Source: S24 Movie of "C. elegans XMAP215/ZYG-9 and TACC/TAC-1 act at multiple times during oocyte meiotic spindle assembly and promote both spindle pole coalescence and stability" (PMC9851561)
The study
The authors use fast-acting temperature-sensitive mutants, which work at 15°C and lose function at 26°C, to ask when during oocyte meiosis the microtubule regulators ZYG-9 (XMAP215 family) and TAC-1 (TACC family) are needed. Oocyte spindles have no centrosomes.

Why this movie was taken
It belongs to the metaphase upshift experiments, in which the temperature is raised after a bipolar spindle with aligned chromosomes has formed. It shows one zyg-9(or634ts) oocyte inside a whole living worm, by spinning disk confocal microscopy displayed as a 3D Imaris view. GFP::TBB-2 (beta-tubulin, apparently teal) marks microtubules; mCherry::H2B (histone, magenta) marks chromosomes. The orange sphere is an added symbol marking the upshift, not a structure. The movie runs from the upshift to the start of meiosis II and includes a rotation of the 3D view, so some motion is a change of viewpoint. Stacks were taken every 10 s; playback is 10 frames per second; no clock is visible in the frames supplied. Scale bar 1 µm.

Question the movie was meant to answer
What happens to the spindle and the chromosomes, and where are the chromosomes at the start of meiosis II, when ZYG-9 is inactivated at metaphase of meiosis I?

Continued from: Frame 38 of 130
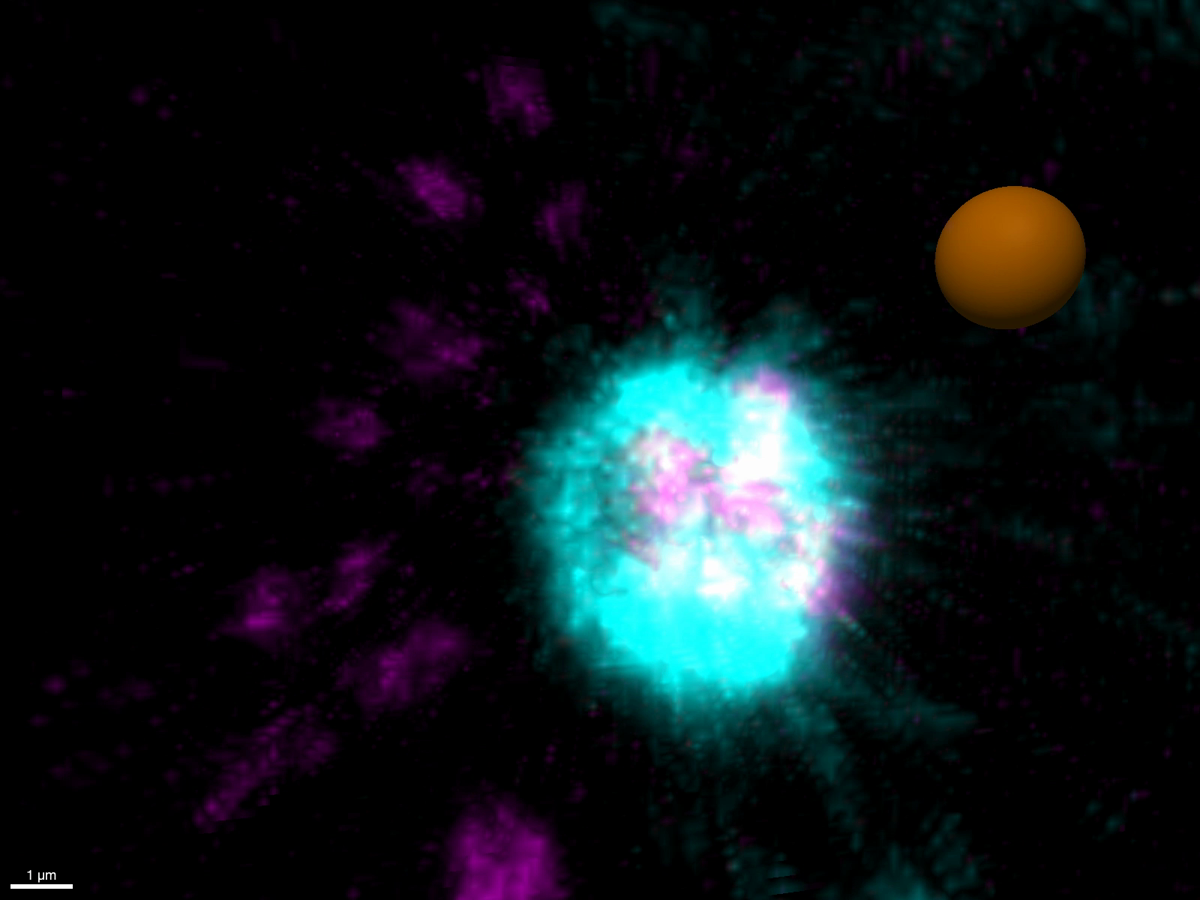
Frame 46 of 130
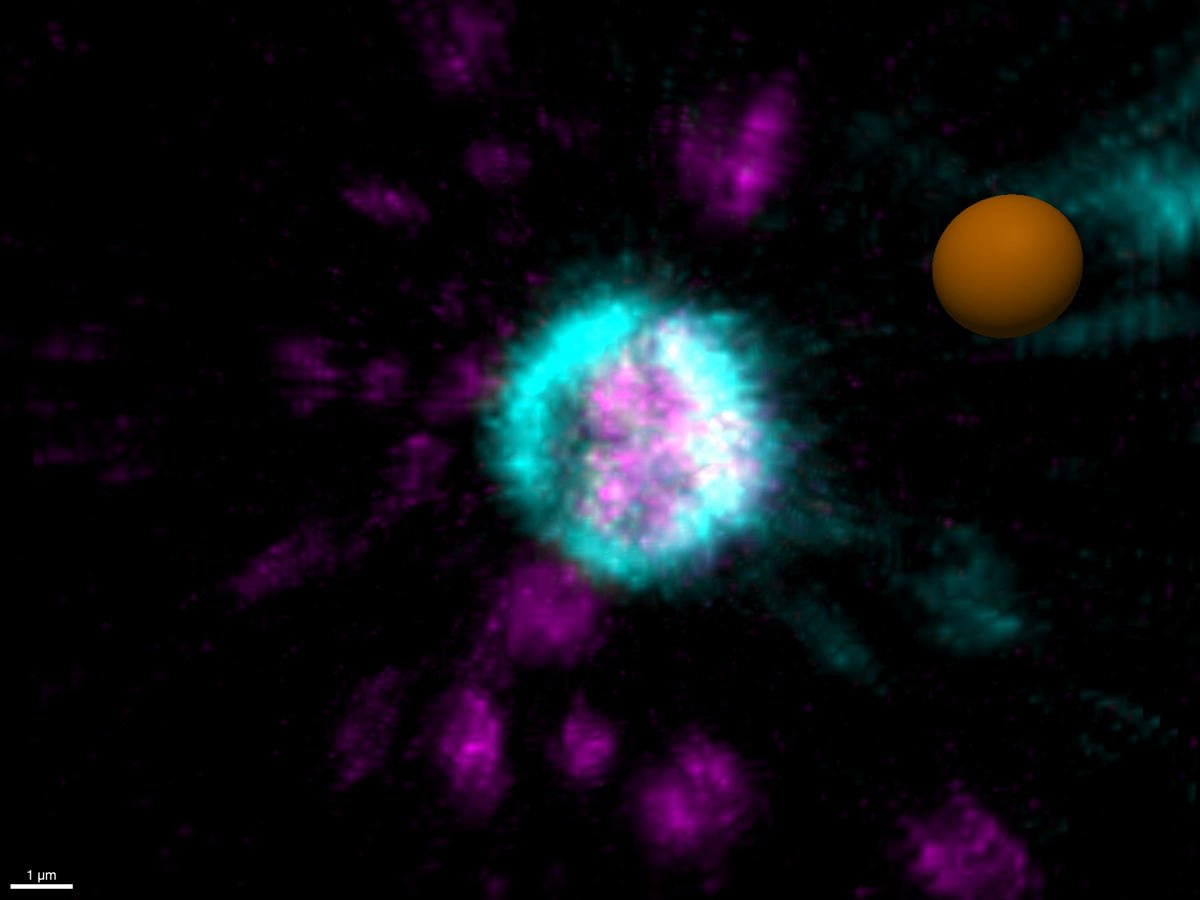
The oocyte's spindle compacts, and its two dense microtubule masses give way to a more even shell around the chromosomes. Over roughly 80 s the dense body shrinks from about 5.6 to 4.5 µm across and loses about 40% of its tubulin signal. The broad GFP::TBB-2 cap thins first and most, leaving a band along one side and a rim around the rest. The spindle may be losing microtubules from its poles as it nears anaphase, as normal oocytes do, but turning end-on toward the viewer could also make a ring. Control oocytes from the same study also round up into a compact body just before anaphase, so this step by itself is not a sign of ZYG-9 loss.

The chromosomes gather with it. The outlying flank clump stops protruding, and separate clumps blur into one broad off-centre group, partly overlapping the rim. There are still no clearly opposed sets, although sets separating along the line of sight would be hidden.

A large histone body emerging beside the spindle moves the same way as other nuclei, so it is probably a nucleus passing behind, not an expelled chromosome.

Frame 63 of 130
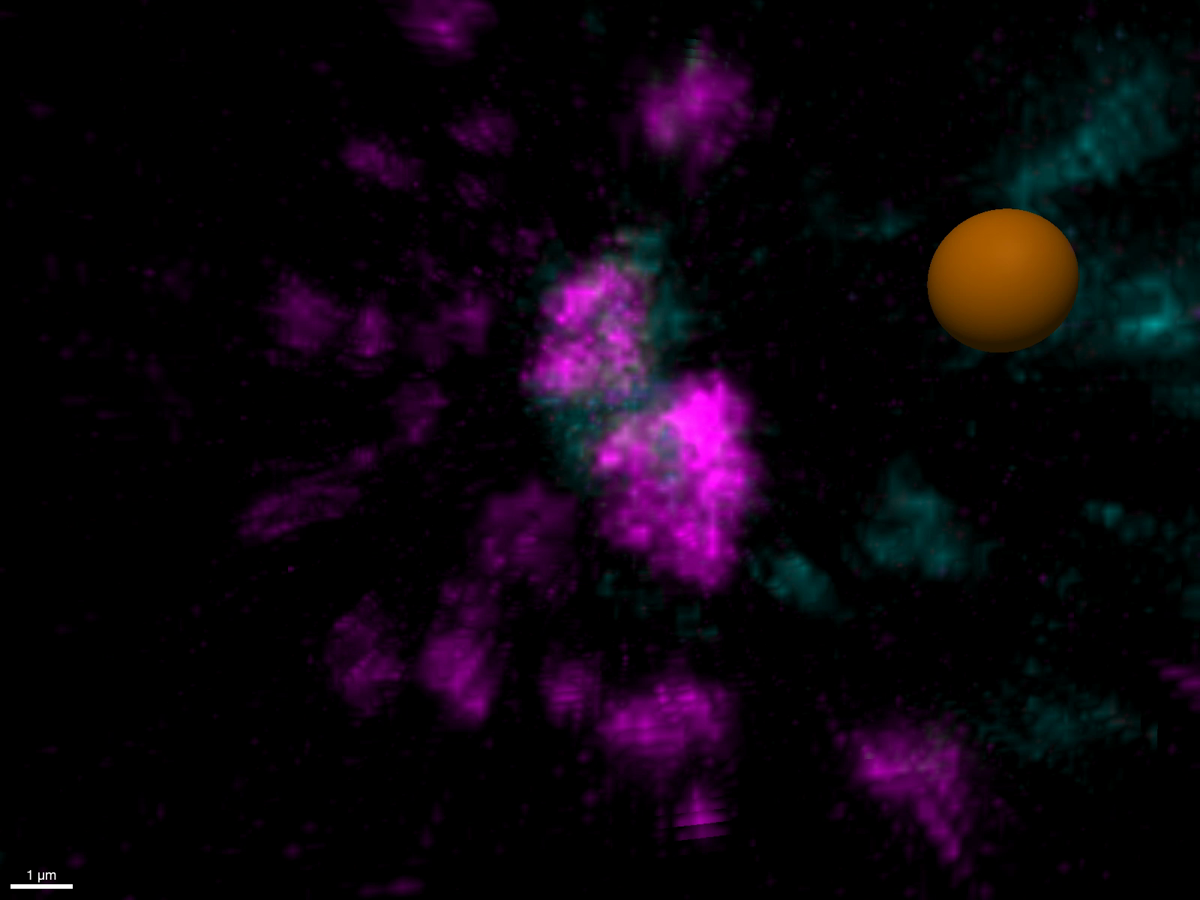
The oocyte has dismantled most of its spindle, and its chromosomes have parted into two masses, so this is probably anaphase I, but it is slow. GFP::TBB-2 around the chromosomes falls by more than half in the first minute, from a dense shell to a faint crescent, and by about 85% overall, leaving weak patches beside and between the masses. Tubulin elsewhere does not fade comparably, so this is real microtubule loss and not just an end-on turn.

The chromatin divides within about 20 s, roughly along the line that had joined the two tubulin masses, which suggests that the weaker side still served as a second pole. The centres then move only from about 1.5 to 2.7 µm apart in some 160 s, and the masses nearly touch. One mass looks about twice as large and is two-lobed for a while; an unequal division or a difference in depth could explain that. In control oocytes of the same study, separation at this stage covers more than 1 µm in half a minute, and dense tubulin fills the gap. Only faint tubulin lies there here. Central microtubules are thought to push oocyte chromosomes apart (PMC5684144), so weak pushing could explain the slow start. No polar body is identifiable yet.

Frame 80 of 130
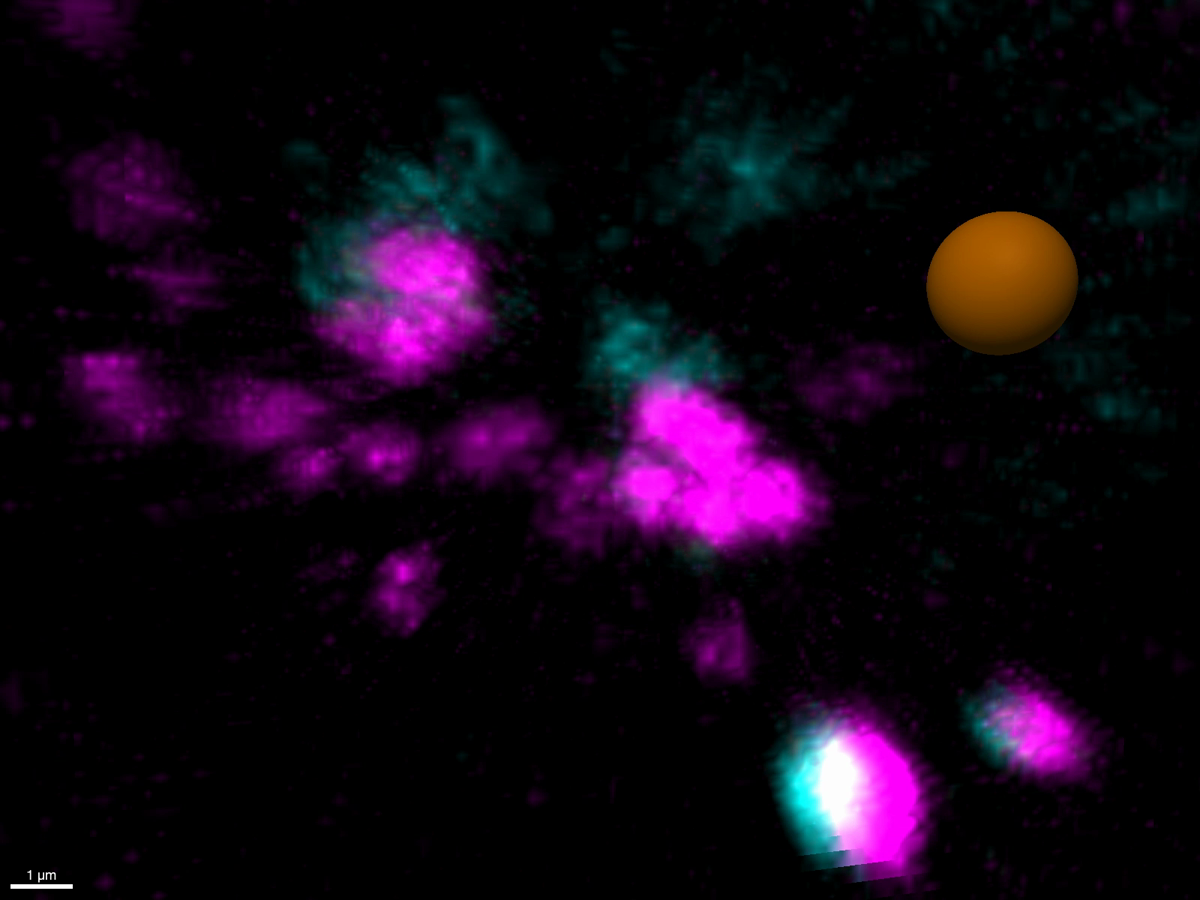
The oocyte's two chromosome masses keep moving apart, which supports anaphase I with real segregation despite ZYG-9 inactivation. Over nearly three minutes, little changes at first, then the distance between their centres grows steadily from about 2.7 to 5.5 µm. Neighbouring nuclei rearrange too, so turning may exaggerate this distance, but a clear gap now replaces near contact.

The gap opens almost without a central microtubule array. GFP::TBB-2 gathers in a small patch beside the brighter mass and briefly reaches partway across, but by the end much of the gap holds almost none, while ragged tubulin collects around the other mass. In control oocytes of the same study, a continuous array spans the sets at this separation. The chromosomes may be pushed by too few microtubules to see, or carried by movement of the cytoplasm or the chromosomes' surroundings. No second spindle is recognisable.

The brighter mass becomes more distinctly lobed. The other dims, then brightens and broadens, so much of the size difference is probably a depth effect. Neither can yet be assigned to a polar body. The intense bodies entering from outside the view are not expelled oocyte chromosomes.

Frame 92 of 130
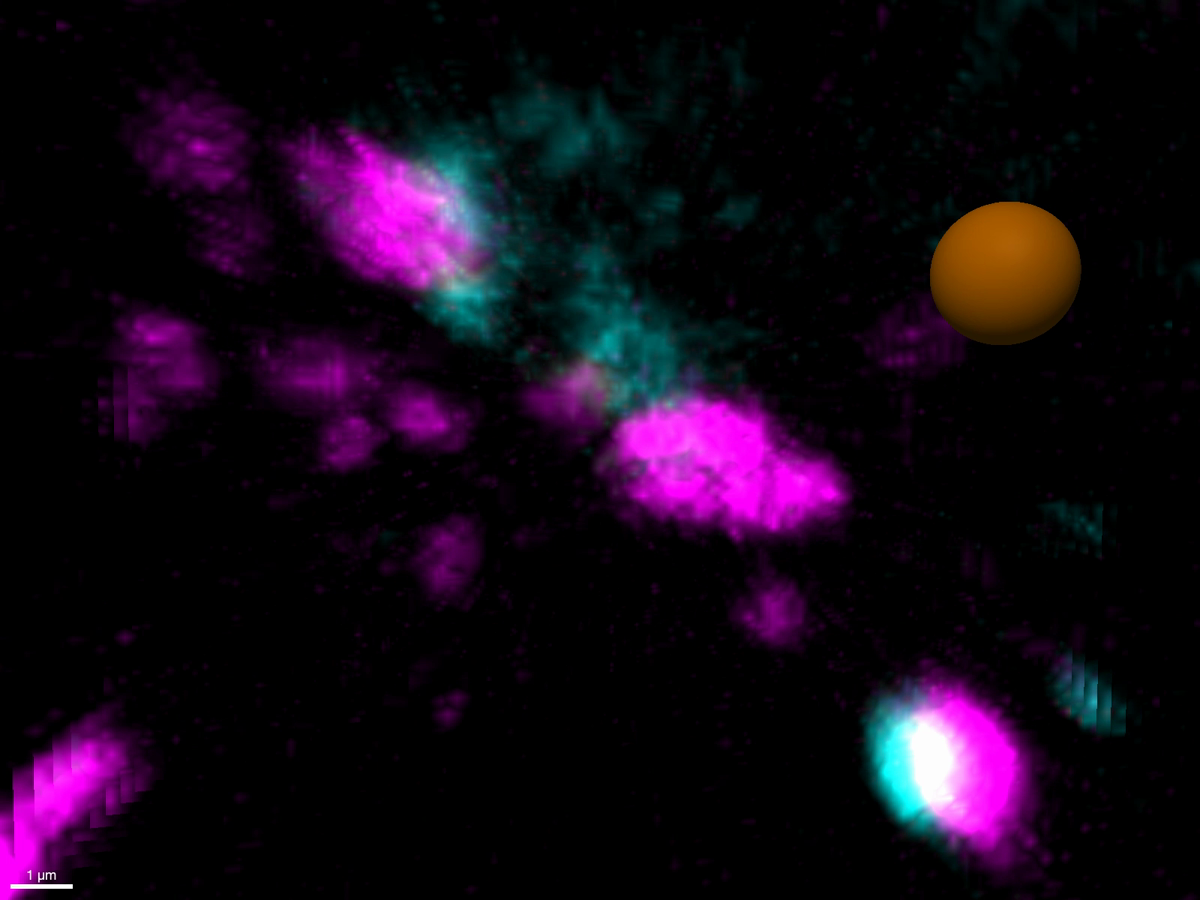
The oocyte appears to be finishing anaphase I separation: its two chromosome sets part a little further, then hold their distance while microtubules begin to fill the space between them. Their centres move from about 5.5 to 6.5 µm apart in the first 40 s or so, then stay near 6.6 µm.

GFP::TBB-2 briefly tightens into a bright tuft on the inner face of the brighter mass, then loosens toward the other set. Tubulin around that other mass begins mostly on one side of it; a separate patch then appears on the facing side and becomes a band there. Signal in the gap rises several-fold, but only after most of the separation is over. Microtubules facing each other across the gap fit a late anaphase array better than a new meiosis II spindle, although early regrowth remains possible.

The brighter mass stays lobed and the other elongates, perhaps partly by turning. Neither shows signs identifying it as a polar body.

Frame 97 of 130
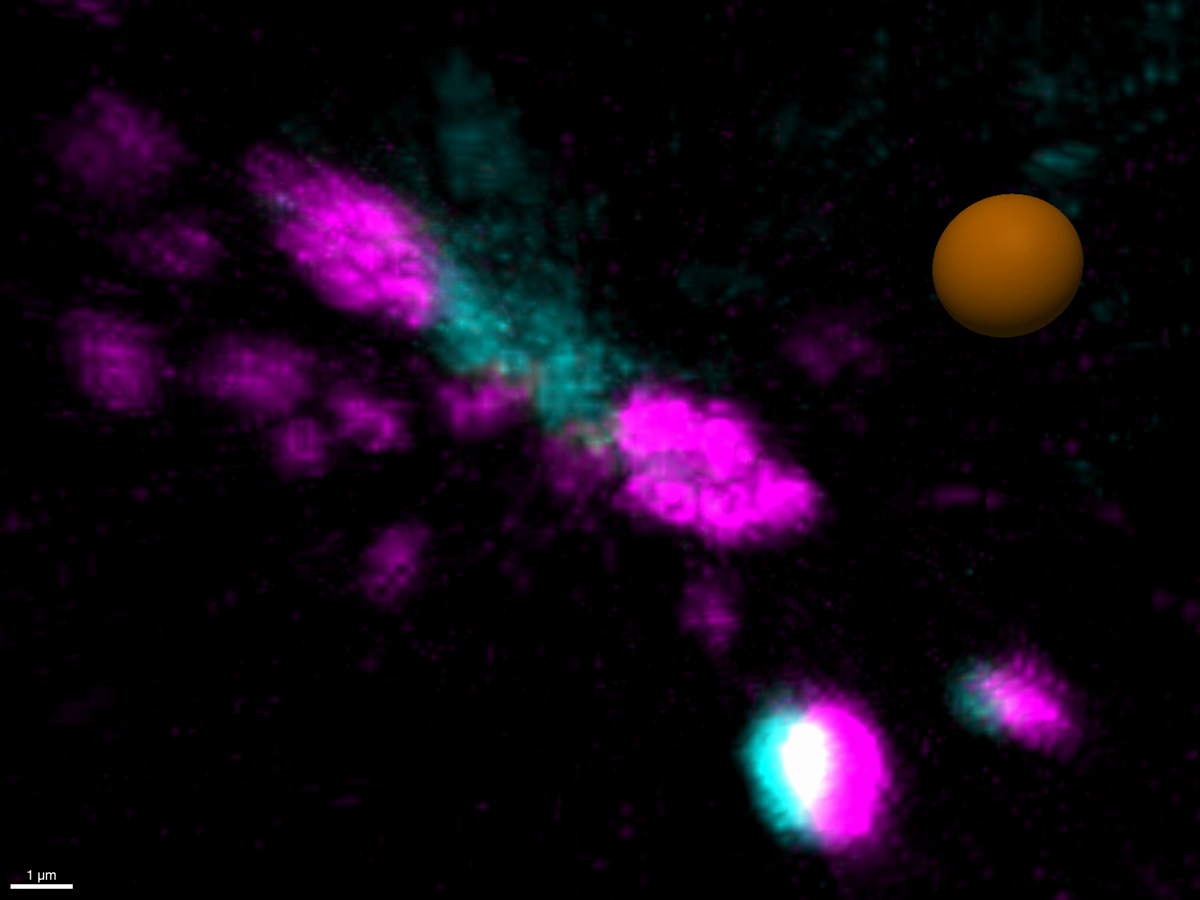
The oocyte now has a continuous microtubule array between its two chromosome sets, which strengthens the reading of anaphase I despite ZYG-9 inactivation. The two GFP::TBB-2 patches extend toward each other and meet within about 30 s. The resulting band then broadens and stays linked, while the set centres remain about 6.6 µm apart. Total signal in the gap rises by more than half, so this is not only existing patches lining up; new assembly, or sliding and bundling of microtubules from elsewhere, is filling the gap.

The order is unusual. In control oocytes of the same study the central array is densest when the sets first part and thins as they move away; here it forms after separation has stalled. It is therefore probably bridging the sets more than driving them, and may come too late to guide polar body formation.

The brighter set resolves into several lobes, probably individual chromosomes. Dim histone clumps beside the array shift relative to both sets, much as nearby nuclei do, so they are not clear lagging chromosomes. No polar body is identifiable.

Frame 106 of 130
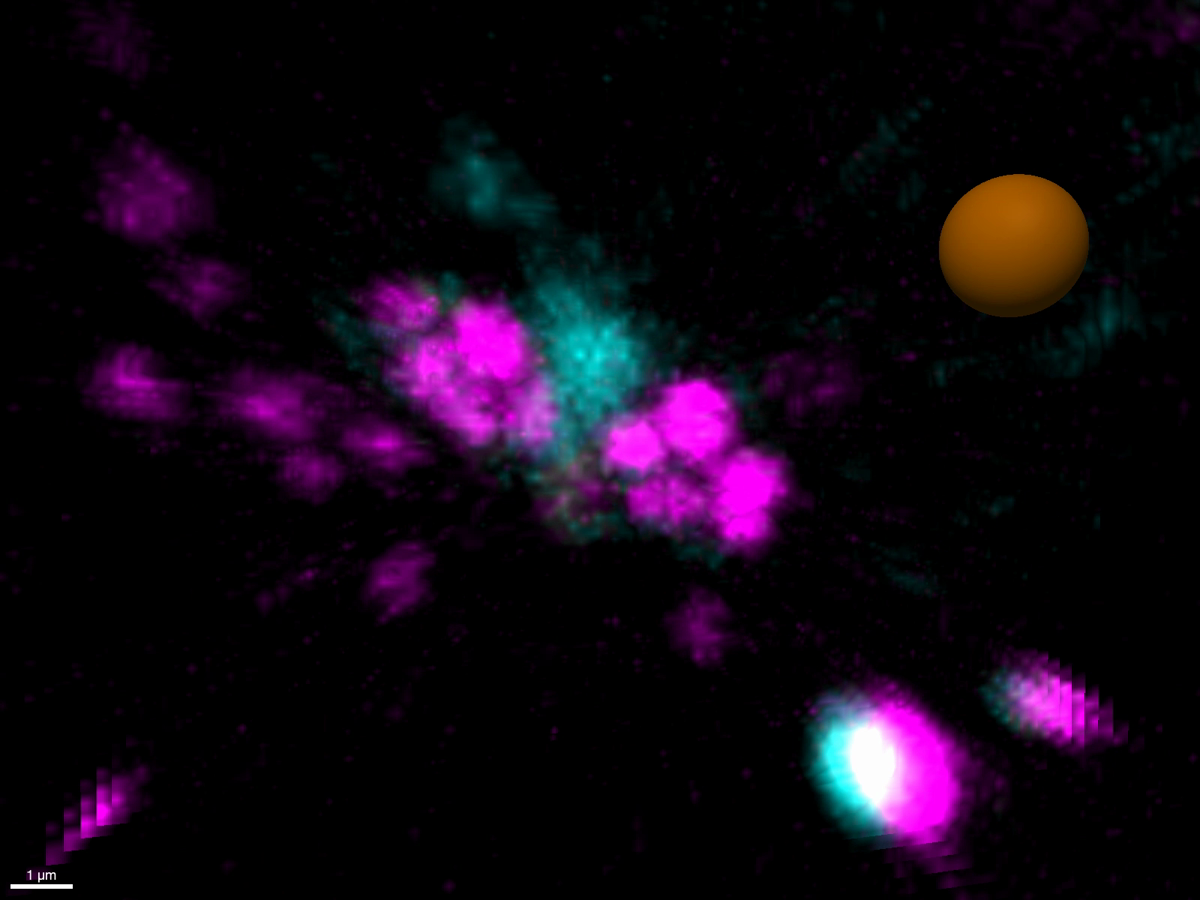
The oocyte's two chromosome sets are coming back together, so anaphase I separation is reversing and polar body extrusion may be failing. Over about 90 s their centres close from about 6.6 to 3.9 µm, roughly 1.8 µm per minute, while several neighbouring nuclei keep roughly their spacing. That argues against a change of viewpoint, although the anaphase axis could be tilting in depth; in a control oocyte of the same study the sets also look closer late on, so apparent approach alone is not proof of failure.

As the gap closes, the GFP::TBB-2 band between the sets shortens into a wedge touching both. It is brighter at its core but holds less tubulin in total, so microtubules are probably being lost as the sets return. They could be pulling the sets together or simply yielding to them. In oocytes lacking katanin, contractile rings can constrict, then regress and release chromosomes back into the oocyte (PMC7571700); something similar could happen here, but membrane is unlabelled.

Both sets also loosen into distinct lobes, probably individual chromosomes. Separation of the chromosomes left in the oocyte has been used to mark the start of meiosis II (PMC7571700), and here both sets show it. The wedge may be an anaphase remnant or early meiosis II assembly; it has no poles yet.

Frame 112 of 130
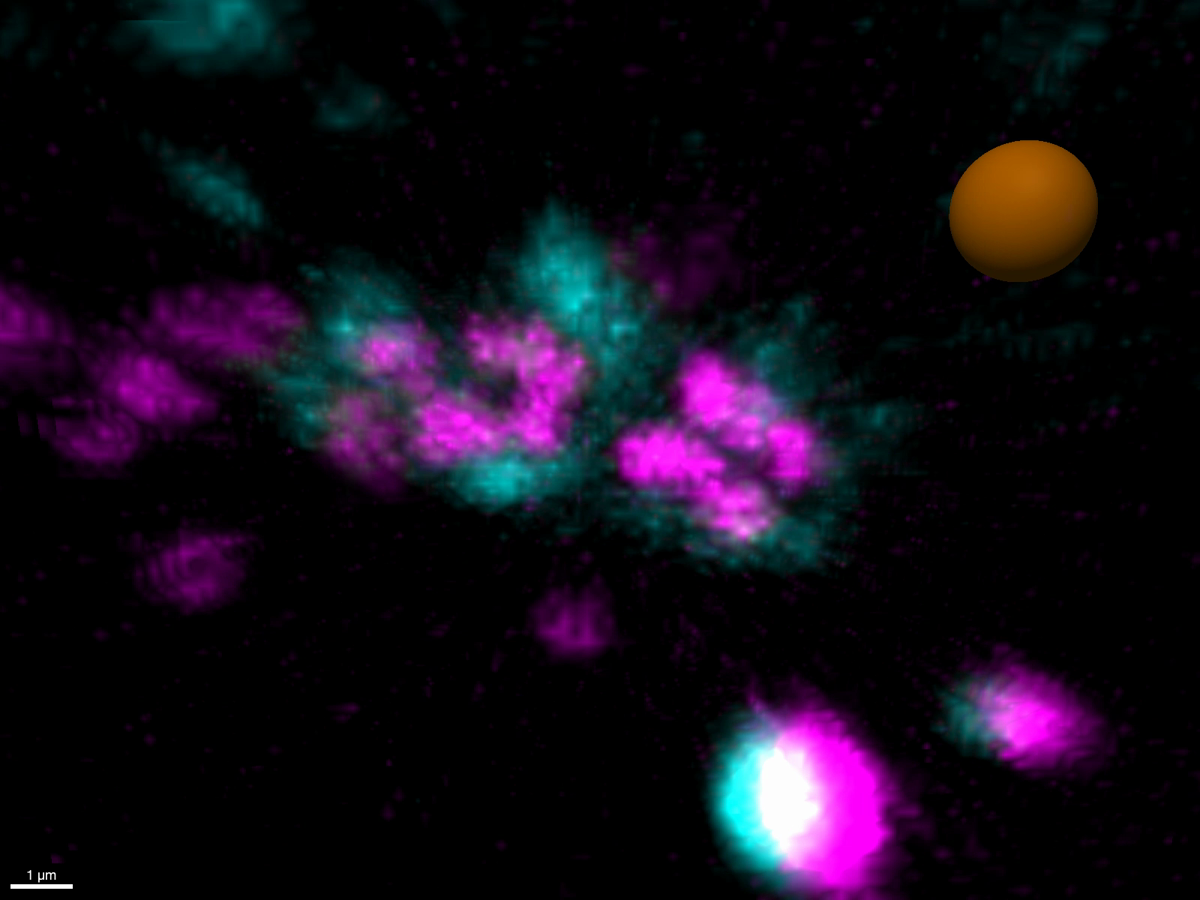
The oocyte appears to be starting meiosis II spindle assembly around both chromosome sets, as expected if neither was sealed off in a polar body. Over about a minute, GFP::TBB-2 first appears along the outer edges of the sets, then builds up, so that by the end a loose, patchy shell surrounds most of both. Tubulin elsewhere does not rise to match, which favours local assembly near chromatin over a general brightening. My previous note left open whether the tubulin was only an anaphase remnant; growth on the outer sides makes that less likely, although the wedge between the sets may still be one.

The sets stop closing and stay about 4 µm apart, so they have not merged. Each spreads into lobes around a darker centre, probably individual chromosomes being moved apart by the new microtubules, though turning could add to this. A dim clump beside the outer set may be a passing nucleus. No poles have formed, and without a membrane marker, failed extrusion remains an inference.

